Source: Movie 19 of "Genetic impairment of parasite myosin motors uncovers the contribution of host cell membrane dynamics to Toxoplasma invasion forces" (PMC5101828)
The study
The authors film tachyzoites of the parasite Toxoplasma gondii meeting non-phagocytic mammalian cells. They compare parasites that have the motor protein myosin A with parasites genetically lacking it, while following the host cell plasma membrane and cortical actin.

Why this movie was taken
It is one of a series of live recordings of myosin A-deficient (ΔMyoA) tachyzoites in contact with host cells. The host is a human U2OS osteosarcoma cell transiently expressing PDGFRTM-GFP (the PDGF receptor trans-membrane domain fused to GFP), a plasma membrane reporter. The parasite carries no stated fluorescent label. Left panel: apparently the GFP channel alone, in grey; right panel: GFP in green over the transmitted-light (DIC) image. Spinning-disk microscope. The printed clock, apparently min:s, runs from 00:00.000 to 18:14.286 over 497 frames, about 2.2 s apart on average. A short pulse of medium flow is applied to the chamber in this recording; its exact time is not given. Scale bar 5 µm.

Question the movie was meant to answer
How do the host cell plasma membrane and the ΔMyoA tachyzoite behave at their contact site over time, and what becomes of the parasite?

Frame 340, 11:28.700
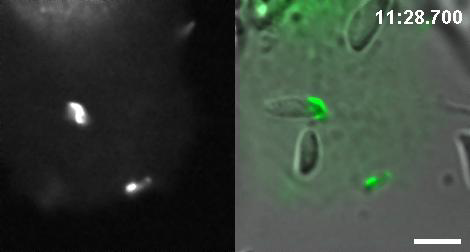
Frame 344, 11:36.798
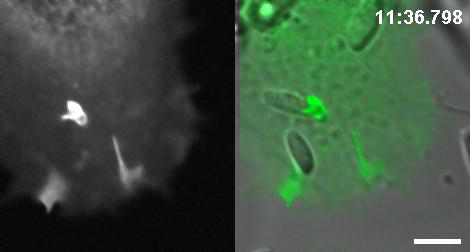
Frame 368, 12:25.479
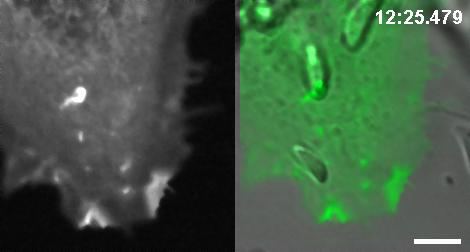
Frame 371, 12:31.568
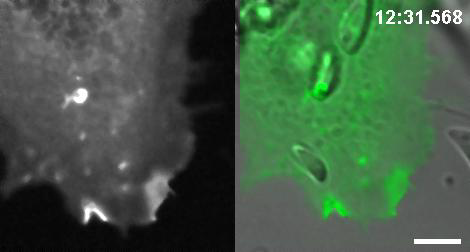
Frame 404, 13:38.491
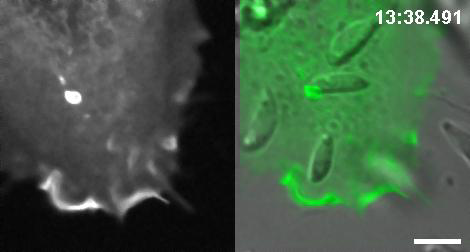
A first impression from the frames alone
The twisted pocket may end as an empty, nearly sealed vacuole tethered to a parasite that never entered. Seen: the sleeve goes from an open crescent (219) to a twisted patch (340), then a knot with a tail (355-397), then a dim-centred ring about 1.5 micrometres wide that persists from 405 to 474 beside nearly 6 micrometres of external body. Its outline changes with the body's movements (round, heart-shaped, narrow oval, angular at 426, 440, 454, 474), so a mechanical link probably remains. Inference: neck twisting that would normally help close a vacuole behind the parasite may instead close the pocket ahead of it once the body has slipped out, uncoupling vacuole sealing from entry. PDGFRTM-GFP cannot distinguish a sealed vesicle from a cup viewed end-on.

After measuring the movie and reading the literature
Small membrane pocket lingers beside a failed parasite
In one filmed event, after a Toxoplasma parasite lacking myosin A backed out of a host cell, a ring-shaped remnant of host membrane about 1.6 to 2 micrometres wide stayed near its tip for about two and a half minutes, but whether the remnant was sealed or empty was not tested.

What cannot be tested comes first. This is one event in one optical plane. Whether the ring is sealed, what it contains, and whether twisting closed it are all untested. An attempt to register the field after the flow pulse failed.

The parasite lacks myosin A and is held by its front end in a sleeve of host membrane. The paper uses the movie (Fig. 7c) to show the tunnel bending, rotating and retracting until the parasite is freed and washed away. The first reader asked whether the sleeve ends as an empty, almost sealed vacuole.

The ring is real. From frame 405 to 478 there is a closed GFP outline with a dim centre, 1.6 um across at first and nearly 2 um at the end. The parasite lies beside it with 4.5-5.9 um of body outside. Apart from one 12 s gap, the signal can be followed back to the sleeve.

The story leading to the ring is weaker. The 'knot' is a saturated display that becomes a ring in a single step, across that gap and a contrast change. The same sleeve already looked like a ring at 278-284, while it was on the parasite apex, and around 326-336. A dim centre therefore does not separate a vesicle from a cup.

The link to the parasite is only partly supported. Ring displacement follows nearby motion (Spearman 0.42, 61 pairs, 0 of 53 circular shifts as high). But the ring barely moved in 4 of the 6 strongest-motion pairs, pointed at the parasite pole in only 11 of 23 frames, and the gap to the pole widened to 0.8-1.0 um late.

After the pulse neither parasites nor ring are visible. A sealed internal compartment might have stayed, but 79 s are missing and the ring's site may be out of view.

None of three other fluorescent failed entries shows a lasting empty ring. In Movie 17 a similar pocket, with parasite material inside for part of the time, shrinks and is lost; Movies 18 and 20 lose their tunnel or cup. These support retraction in general, but the persistence and growth of the ring here are not what those movies show. Movie 10 is a successful entry whose vacuole lasts for hours.

The best reading is a residual cup left by tunnel retraction (about 70%, inference). A sealed empty vacuole remains possible (about 10%). The nearest opened paper is the source itself; only the late ring is undisplayed there. Withdrawal from a membrane pocket is in print. A surface quencher at the ring stage, with a z-stack, would decide it.

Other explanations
1. Empty, sealed or nearly sealed vacuole closed ahead of the extruded parasite (about 12%; 1 event, sealing untested). For: smooth closed outline, persistence, slow growth, widening gap, parasite mostly outside. Against: no 3D or lumen test; core/rim no darker than the earlier occupied sleeve; no ring found after the flow. Closure by neck twisting is pure inference: bending and swinging of the whole tunnel are visible, rotation of the neck itself is not resolved.
2. Cup still holding the conoid or a pinched-off piece of parasite apex (about 12%). For: Movie 17's pocket contains dark DIC material; the paper describes a zoite almost split at a constriction; external length 4.5-5.9 um leaves room for a hidden tip. Against: no dark content resolved here, though the green overlay hides it.
3. Host bleb or ruffle remnant unrelated to the entry pocket (about 4%). Against: the signal is followed from the sleeve, apart from the 12 s gap.
4. Display artefact (about 2% for the ring, which survives several gain settings at 405-478; high for the knot-to-ring step).

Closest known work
PMC5101828 (source, opened by passages) is the nearest: same event, read as tunnel retraction and release. Left as new: only that a small ring persists for about 2.5 min near the released parasite, in one event.
PMC4316648 (opened by passages): toxofilin-deficient tachyzoites engage a PM fold, fail, and disengage, with rotation before leaving the invagination (Movie 15 there). Differs: different mutant; fate of the emptied pocket not described in the passages read.
PMC8206130 (opened by passages): malaria merozoites ejected after internalisation in cholesterol-depleted red cells; cites Pavlou 2018 for twisting as a sealing mechanism in Toxoplasma. Differs: no empty sealed vacuole described in passages read.
PMC7723409 (opened by passages): SUB2-null merozoites, abortive invasion with presumed failed sealing and red-cell lysis; different outcome.
PMC7340009 (opened; keyword search returned nothing on empty vacuoles). Pavlou 2018 was not found in the search and not opened; known here only through PMC8206130. 'Evacuoles' in blocked entry are recalled from memory; my searches did not find them.

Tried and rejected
Knot-to-ring as a real event: rejected as evidence, it coincides with saturation release and a clock gap. Integrated GFP over background as membrane conservation: unusable, per-frame scaling and focus change the background. Registration of the post-flow field by DIC and GFP: failed. Ring protrusion pointing at the parasite throughout: only 11 of 23 frames within 45 degrees. First automatic track switched objects or thresholds in some frames and was replaced for the ring stage. First overlays used a wrong panel offset; redone with 240, -4.

